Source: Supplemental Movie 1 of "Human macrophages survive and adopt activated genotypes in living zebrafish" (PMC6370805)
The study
The authors put primary human monocytes and macrophages into living zebrafish larvae, by injection into the hindbrain or the bloodstream, and examine the human cells in this host, which is kept at 28.5 °C rather than 37 °C.

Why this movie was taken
It follows human cells injected directly into the circulation. Human monocytes were cultured with human M-CSF for eight days at 28.5 °C (label: "Macrophages derived at 28.5C"), labelled with a dye and injected into a 2-days-post-fertilization fli:GFP larva. A companion movie uses cells cultured at 37 °C. Green: blood vessels (fli:GFP). Blue: injected human cells. Grey: apparently transmitted light. Three panels, labelled Head, Trunk and Tail. The larva is anaesthetised and embedded in agarose on its side. Each frame is an average-intensity projection of a confocal stack (33 planes, 2 µm apart), one every 10 min, starting about 3 h after injection. The printed clock runs from 00:00 to 16:00 (h:min); the caption says 15 h. Scale bar 100 µm.

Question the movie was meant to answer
Where are the injected human cells in the larva, and what, if anything, do they do over time?

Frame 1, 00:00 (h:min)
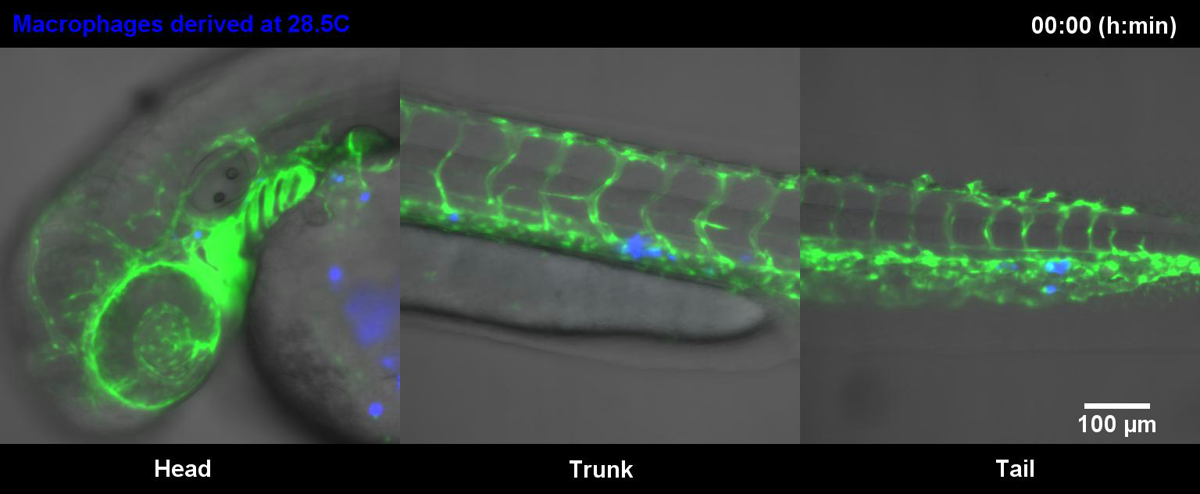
The system is a two-day-old zebrafish larva carrying human monocyte-derived cells in its circulation. Blood leaves the heart through arteries, passes through narrow vessels such as the intersegmental vessels between the somites, and returns through the cardinal veins and the common cardinal vein over the yolk. Endothelial fli:GFP outlines this network; the massive signal behind the eye and its stripes below the ear are probably pharyngeal arch mesenchyme, which also expresses fli, so not all GFP there is vessel.

Human macrophages normally live at 37 °C and rely on human M-CSF for survival, and fish M-CSF may not substitute. The experiment asks whether cells pre-adapted to 28.5 °C lodge, survive, crawl or leave vessels.

About three hours after injection, human cells have already spread through the body. A few sit near the ear and over the yolk, where a large diffuse signal is probably an out-of-focus cluster. In the trunk and tail they lie along the ventral axial vessels and caudal venous plexus, singly or clumped, while the intersegmental vessels look essentially empty. Cells sharp enough to see are probably arrested, since freely flowing cells would blur out. Most look rounded, but one frame cannot show whether they are attached, migrating, inside the lumen or outside it.

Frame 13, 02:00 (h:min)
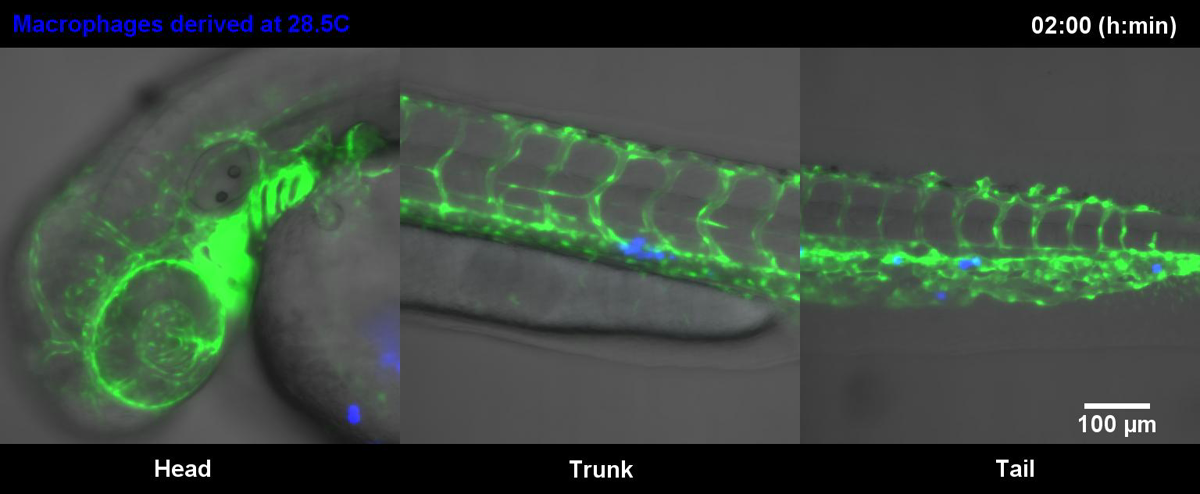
The human cells are still being redistributed, and many that looked arrested are held only loosely. The clearest case is the clump in the dorsal caudal plexus: measured against the vessels it travels about 140 µm toward the trunk, at over 2 µm/min in the first hour and much more slowly after that, and it stays a clump. That is far below blood speed but follows the expected venous return, so adhesion-limited rolling or sliding fits at least as well as crawling.

Other plexus cells come and go, several being visible by 00:40 and fewer by 01:00. A ventral cell and one near the tail tip hold position, so the tissue itself is not carrying the clump. In the head, the early cells near the ear and dorsal yolk disappear, and a cell sits in the eye at 01:20–01:30 but is gone by 01:40, probably detached into flow.

Over the yolk, if I have matched cells correctly, one advances ventrally at about 1 µm/min and two end side by side. The diffuse cluster shifts ventrally and fades as it leaves the field. The trunk cluster stays put with only minor reshaping, implying firm adhesion or trapping. No cell clearly leaves a vessel.

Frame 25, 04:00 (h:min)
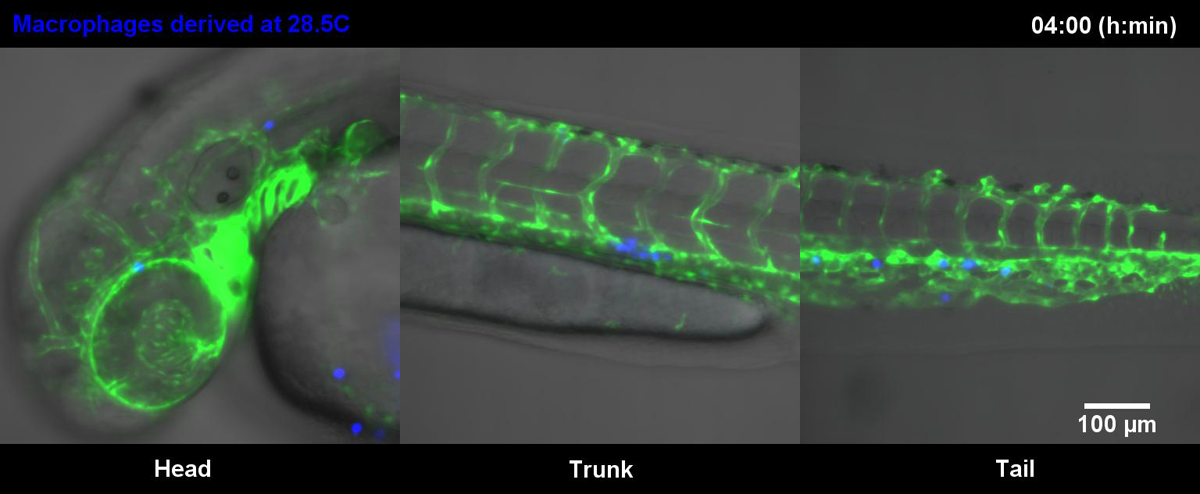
The larva's bloodstream keeps exchanging human cells between organs, while a few stay put, and slow travel can give way to a long stop. The caudal clump that had been advancing trunkward stays essentially still against the vessels from about 02:10; further cells settle beside it from 03:00, and by 04:00 this row has separated into individual cells. It probably met a narrow or adhesive stretch of plexus that also catches later arrivals. Long residence does not guarantee permanent attachment: the cell near the tail tip holds until about 03:20 and is gone by 03:40, although the ventral one has not moved. Brief signals in trunk intersegmental vessels at 02:20, and one in the dorsal longitudinal vessel at 03:00, suggest passage through these narrow vessels, which I had called essentially empty.

On the yolk, one of the paired cells disappears by 02:40, so contact did not hold them together. The other shifts only about 0.2 µm/min, slow enough for tissue drift to account for it. Another cell appears nearby by 04:00.

In the head, an irregular signal in the eye at 03:00 is gone ten minutes later. At 03:30 several cells lie in and around the eye at once; only the one at the dorsal eye margin remains to 04:00, probably lodged in a vessel. The trunk cluster persists, slightly looser and dimmer. No exit from a vessel is evident.

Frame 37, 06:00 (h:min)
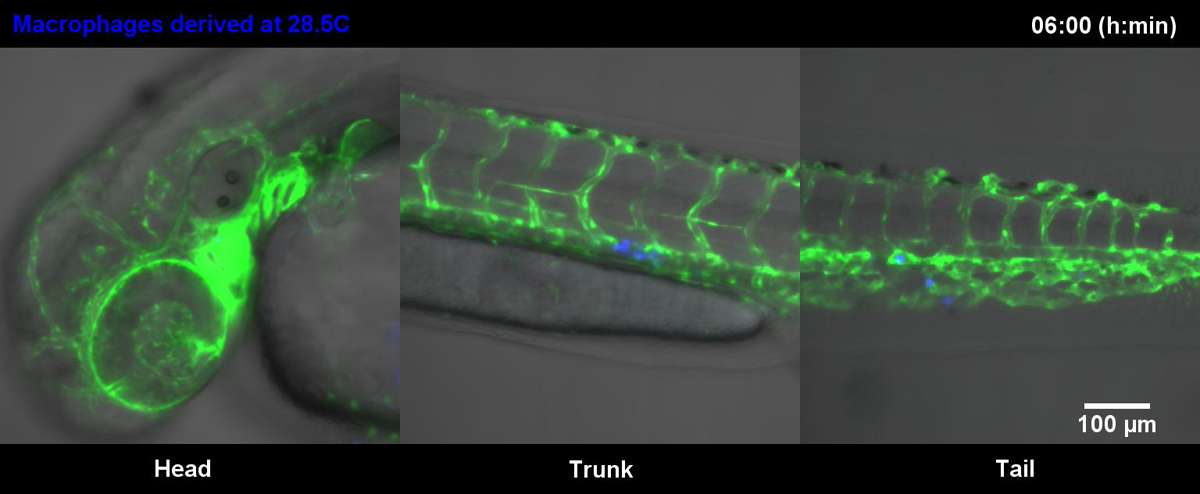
The head and yolk lose most of their visible human cells over these two hours, while slower-moving and retained cells remain in the trunk and tail. Two cells lie in the eye at 04:40, probably in ocular vessels, but none remains by 05:40. The cell at the dorsal eye margin is nearly fixed until 05:20, then elongates and moves along the margin toward the ear, about 20 µm by 05:40 and some 40 µm by 05:50, before it is gone at 06:00. The vessel therefore detained it for over two hours, and it left gradually, by crawling or by being squeezed along with flow. Yolk cells come and go, briefly as doublets, until almost none is left. The circulating pool may be shrinking, but cells could also be outside the imaged regions.

In the dorsal part of the caudal vessels, one cell from the row that split up moves about 60 µm toward the trunk between 04:20 and 05:40, at roughly 0.8 µm/min, while the ventral cell stays fixed. Tissue drift cannot explain it. Active crawling would be supported if it lies in the artery, against flow; in the plexus it would be going with venous return.

Two specks well below cell size settle, one over the pharyngeal arch mesenchyme from 04:40 and one in the plexus from 05:30; these are probably fragments of labelled cells. The trunk cluster persists and dims; extravasation is not evident.

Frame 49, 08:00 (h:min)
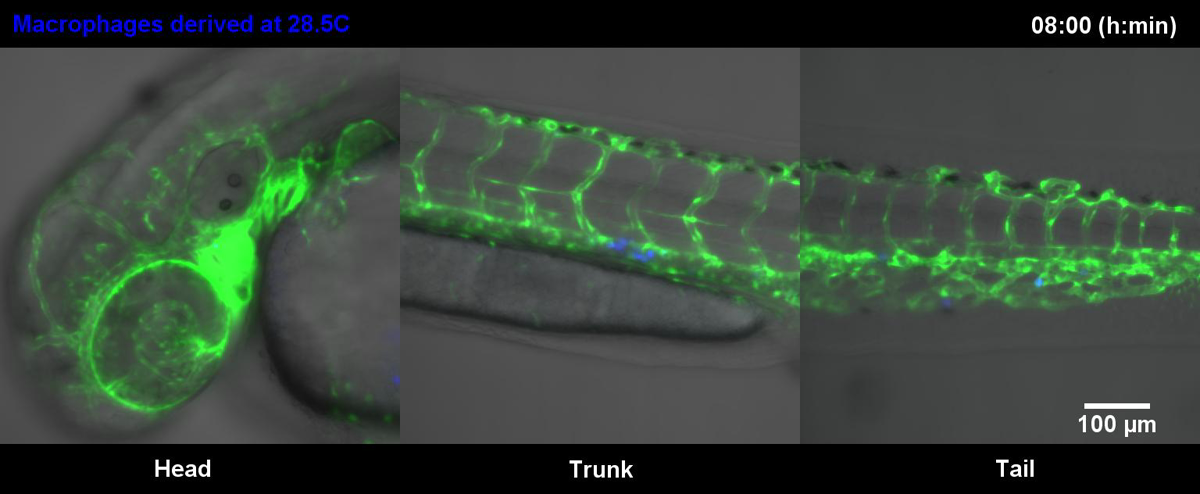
The host circulation keeps delivering human cells, but adhesion or trapping decides how long each stays. In the head, a cell or close pair appears dorsally behind the ear at 07:10, lies about 25 µm farther headward along a thin vessel at 07:30, and is gone by 07:40. Another is seen at the anterior eye margin at 07:30, and a cell, perhaps the same one, at the dorsal margin at 07:40; neither is there at 07:50. These were brief stops.

Near the tail tip, a cell sits at intersegmental level from 07:10 to 07:40. At 07:50 it is gone and two signals lie side by side in the caudal plexus nearer the trunk, one of which remains at 08:00. It may have been released from a narrow vessel into the venous bed, though these could be other cells.

The dorsal caudal cell that had been advancing stays still against the vessels for two hours, until 07:40. A weaker signal about 25 µm trunkward at 08:00 may be the same cell, so its travel is stop-and-go, which does not prove crawling. Its middle neighbour disappears while the ventral cell remains, much dimmer than at first.

The yolk is not quite as empty as I said: one small cell and a faint diffuse signal persist at its edge. The trunk cluster also holds, dimmer, with no clear spreading or extravasation. The specks over the arches and in the plexus do not leave.

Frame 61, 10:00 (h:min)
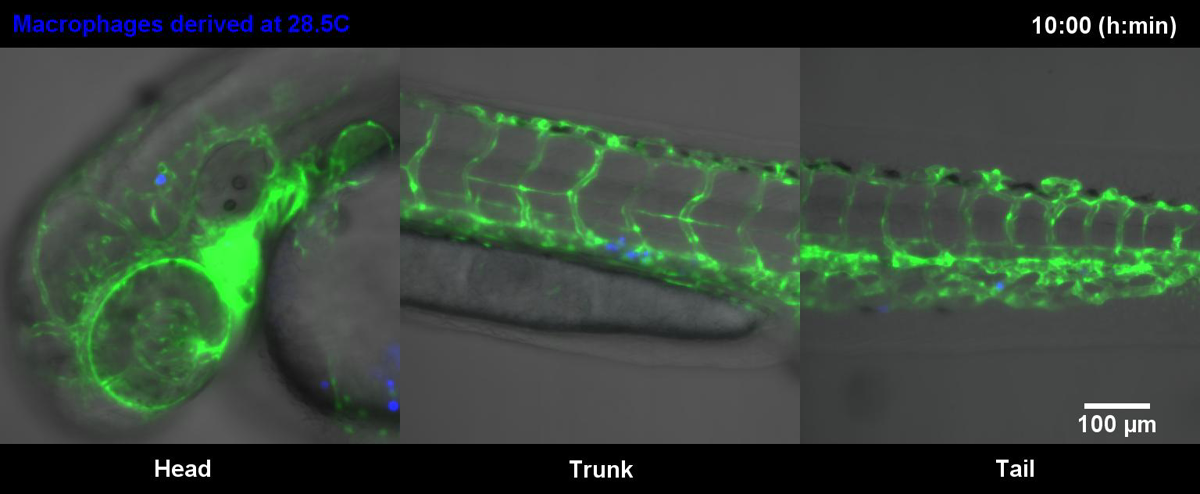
A cell lodged in a hindbrain vessel gives the clearest sign yet of slow local movement. It appears in front of the ear at 08:10 beside a ring-shaped vessel profile and stays there until 09:10. By 09:20 it has elongated and shifted roughly 20 µm ventrally while the ring stays put, then it rounds up and remains to 10:00. Tissue drift cannot explain this. Crawling or squeezing along a narrow lumen fits, although flow could also have pushed a deformable cell.

The dorsal caudal cell continues trunkward by another 15–20 µm to 08:20, growing fainter. From 08:30 a weak signal about 50 µm farther on in the same band, perhaps the same cell, holds still until 09:20 and is then gone.

Elsewhere, exchange continues. The bright cell in the caudal plexus leaves by 08:20, and another lodges there by 09:40. The long-held ventral cell is gone by 08:40, so its attachment was not permanent; another, first seen about 90 µm trunkward at 08:20, then stays fixed. Over the yolk, one cell barely moves while others arrive late, so the supply is not exhausted. The trunk cluster persists at about half its starting signal. No exit from a vessel can be established in this projection.

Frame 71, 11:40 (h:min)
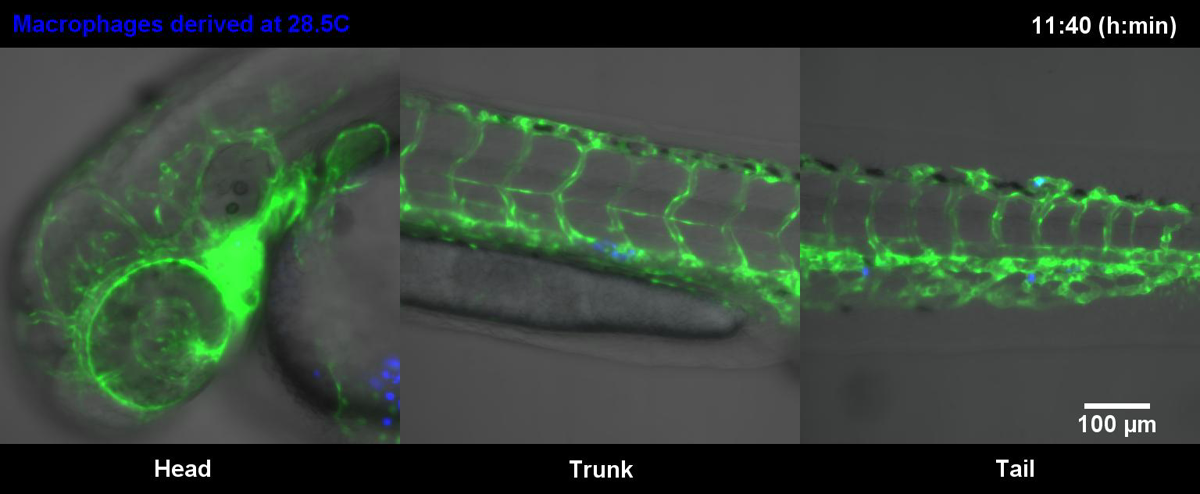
Human cells are still being carried into narrow tail vessels and held there. One lies in the upper part of an intersegmental vessel at 10:50. At 11:00 a signal, probably the same cell, has reached the dorsal longitudinal vessel, where it sits until 11:30; by 11:40 one lies nearly 50 µm farther tailward. If this is one cell, it moves in short steps of several micrometres per minute separated by a half-hour stop, so adhesion or a tight lumen holds it intermittently. Since blood in an intersegmental artery also runs dorsally, this could be halting passage with flow rather than crawling.

In the caudal plexus, the cell lodged since 09:40 is gone by 10:50 after creeping only about 10 µm. Another, seen nearer the tail tip at 10:50, is apparently displaced trunkward by 11:10, as venous flow would carry it, then stops.

The hindbrain cell holds with small shape changes until 11:10 and moves another 20 µm ventrally by 11:20. At 11:30 a matching cell lies about 75 µm farther ventrally, close to the vessels above the eye, and at 11:40 none is left. Its three-hour stay therefore probably ended in release along a vessel. Over the yolk, several more cells gather by 11:40, either arriving or coming into focus. The trunk cluster remains but flattens slightly; extravasation is not evident.

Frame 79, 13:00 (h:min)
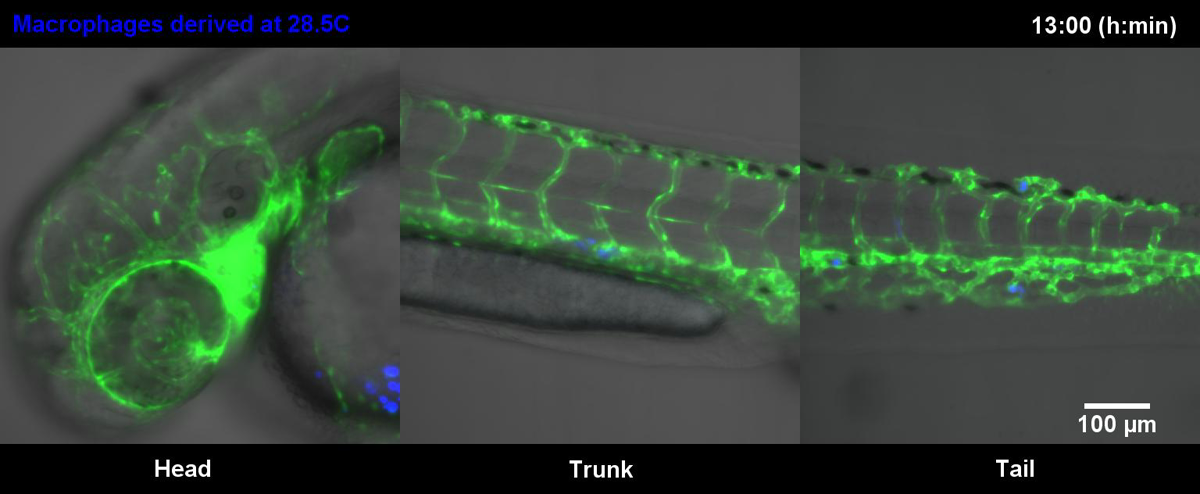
Most visible human cells are now held in place, and few are passing through. The trunk and tail have slid about 20 µm headward, so motion must be judged against the vessels. By that measure the cell in the dorsal longitudinal vessel has stopped for over an hour, and the plexus cell nearer the tail tip barely moves. A second cell appears close to that one at 12:30, and from 12:40 two bodies lie in contact at its site, so a held cell may help catch another. Its neighbour closer to the trunk advances about 25 µm trunkward, rising into the main axial band, at roughly 0.3 µm/min. This is too local for drift, so crawling or adhesion-limited displacement is likely, though flow direction there is unknown.

A faint cell appears at the base of an intersegmental vessel by 11:50, draws out into a streak by 12:50 and lies about 15 µm farther dorsally at 13:00, probably squeezing through the narrow lumen. One cell stops briefly behind the ear at 12:30. The speck over the arch mesenchyme, almost fixed for hours, now moves about 70 µm ventrally between 12:10 and 12:50; a fish phagocyte carrying human debris is one possibility, slow release inside a vessel another.

Over the yolk, rounded cells remain grouped but rearrange. The trunk cluster separates somewhat into two parts, still anchored at the same intersegmental vessel base, without evident extravasation.

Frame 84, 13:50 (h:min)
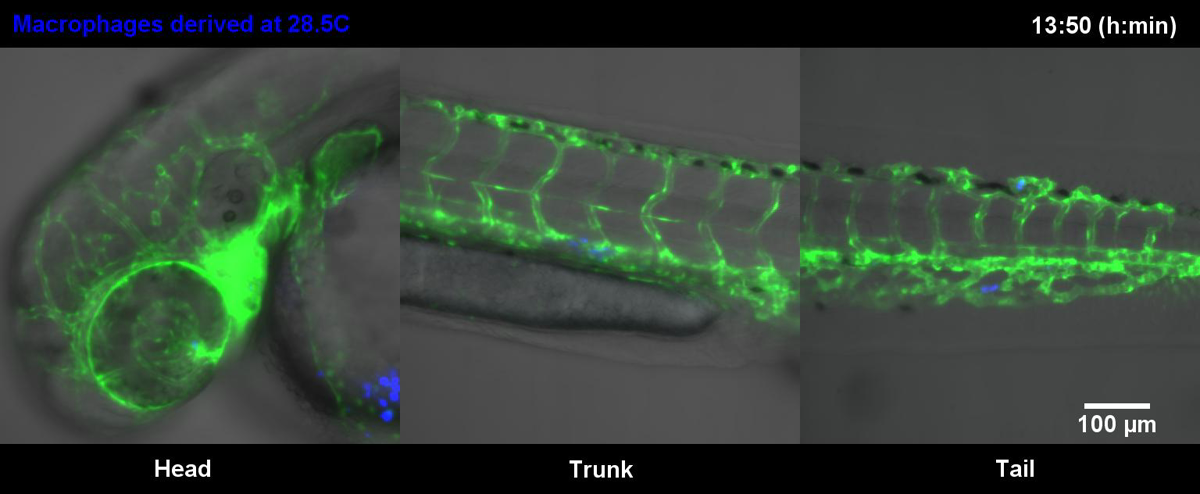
Human cells in the tail vessels are now moving slowly in the same direction, toward the trunk. The pair in contact near the tail tip, which had barely moved, starts advancing around 13:20 and covers about 28 µm by 13:50. Its two bodies change their arrangement, overlapping at 13:20–13:30 and lying in line along the direction of travel from 13:40. Because two bodies were already there at 12:40, after a second cell arrived, this is probably two attached cells rather than one cell elongating, so the shape is no evidence for crawling. The neighbour in the main axial band advances about 30 µm by 13:30, then passes out of the imaged region. The dorsal longitudinal vessel and its lodged cell shift far less, so drift is a minor contributor. Roughly 1 µm/min is far below blood speed. Trunkward travel matches venous return, so adhesion-limited rolling and crawling downstream both fit.

Over the lens, a small signal at 13:10 becomes a bright curl about 30 µm across at 13:20, probably a cell or cells bent around a hyaloid vessel, and only a faint streak is left at 13:30. A signal at the ventral-posterior eye margin at 13:50 may be the same cell leaving through ocular vessels, or a new arrival. The faint intersegmental cell is gone. The trunk cluster loosens into several dimmer pieces, either separating cells or fragments, without evident extravasation. The yolk group persists and rearranges.

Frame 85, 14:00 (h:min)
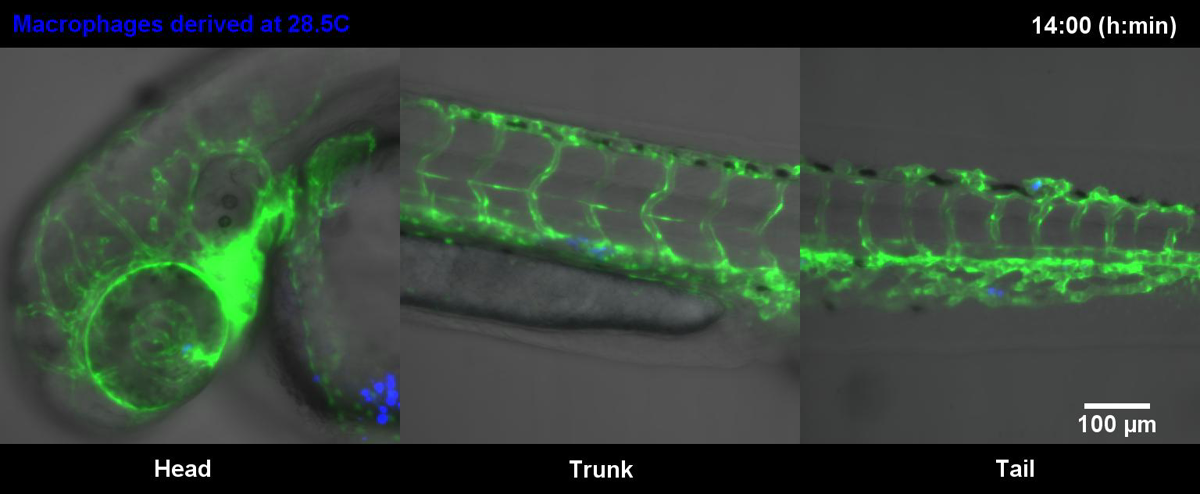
One human cell in the caudal plexus keeps travelling toward the trunk, which is clear only once the tail's own movement is removed. The vessels have slid about 25 µm tailward in ten minutes, carrying the cell in the dorsal longitudinal vessel with them, so that cell is still lodged and only changes tilt. The two-lobed plexus cell lags behind, a net trunkward gain of roughly 15 µm along the plexus, about 1–1.5 µm/min. Its lobes look dimmer and more distinct. This could be an elongated cell squeezing through the venous bed or two neighbours moving together; crawling and adhesion-limited drift with venous flow remain hard to separate.

In the eye, the signal at the ventral-posterior margin lies some 10–15 µm nearer the lens, which argues against my suggestion that it was leaving; the cell is probably moving within ocular vessels. The yolk group and the dim trunk pieces persist with little rearrangement, and no extravasation is evident.

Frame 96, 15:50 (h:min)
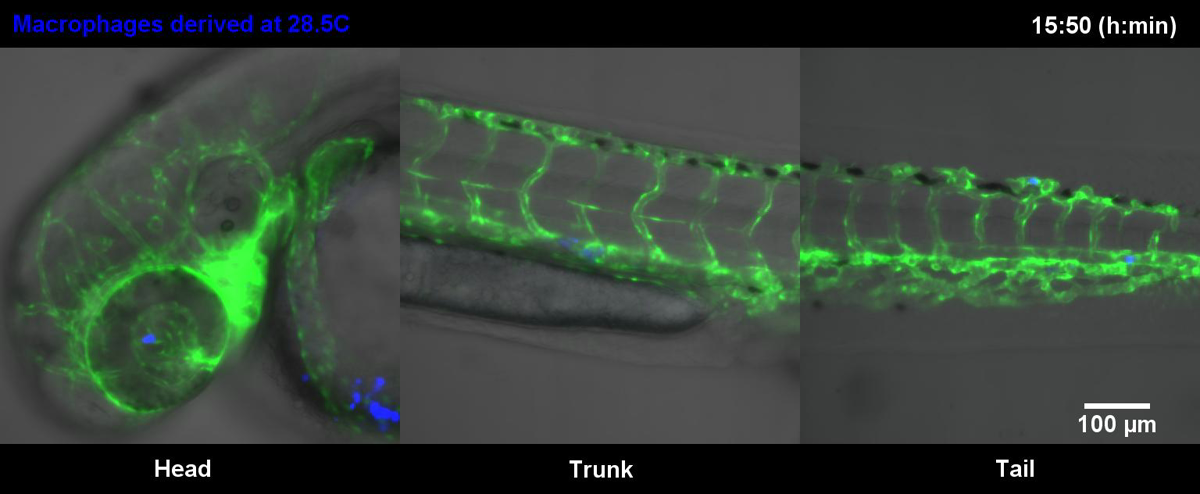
The circulation is still delivering human cells, and local retention still varies widely. A cell behind the ear at 15:00 lies about 30 µm farther toward the head and ventrally at 15:10, if it is the same one, then is gone by 15:20. In the eye, the cell beside the lens is last seen at 14:30. A brighter one over the lens at 15:50 is probably lodged in a hyaloid vessel, either newly arrived or the earlier cell returned.

In the caudal plexus, the slow traveller gains about another 25 µm trunkward by 14:30, when its label looks larger and multi-lobed, and is gone by 14:40. Its restraint ended abruptly after more than an hour of creeping, probably by release into venous flow. A different cell stops in the main axial band nearer the tail tip at 14:10 and stays, as does the one in the dorsal longitudinal vessel, now held at its site for about four hours with almost no loss of brightness.

Over the yolk, rounded cells pack into a tighter ventral clump, suggesting cell–cell adhesion or pooling. The fli:GFP strands beside them have become a clear narrow channel over the front of the yolk, probably the common cardinal vein remodelling, which could itself crowd the cells together. The dim trunk pieces persist at their anchorage, with no evident extravasation.

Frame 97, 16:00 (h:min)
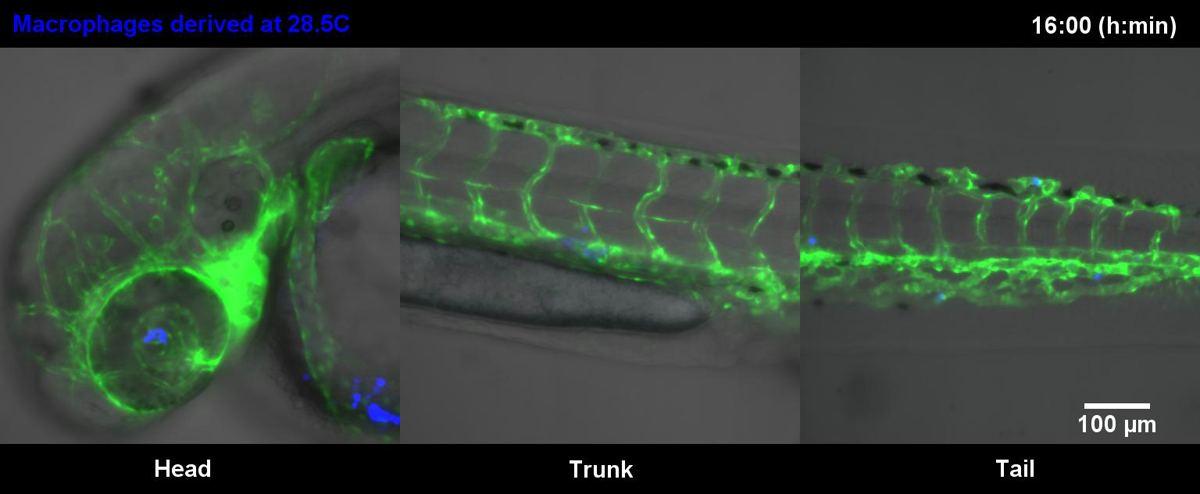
The human cells are still exchanging between vessels at the end of the movie, and some still change shape. Over the lens, the compact signal, about 20–25 µm long, becomes an arch about 35–40 µm across while the eye stays put. It resembles the curl seen there at 13:20, which faded within ten minutes, so a curved hyaloid vessel probably sets the shape. One cell may be bending or spreading along it, or further cells may have lodged beside it; the projection cannot separate these.

In the tail, the axial-band cell held since 14:10 has left its site. A signal in the plexus about 50 µm trunkward and more ventral could be the same cell, released into venous flow and caught again, or another arrival. Cells also appear at intersegmental level and in the ventral plexus closer to the trunk, while the dorsal longitudinal cell remains lodged.

One trunk piece now lies somewhat dorsal to the others, probably separating from them. The yolk clump barely changes. Labelled human material thus persists throughout, but neither extravasation nor active crawling is proven.

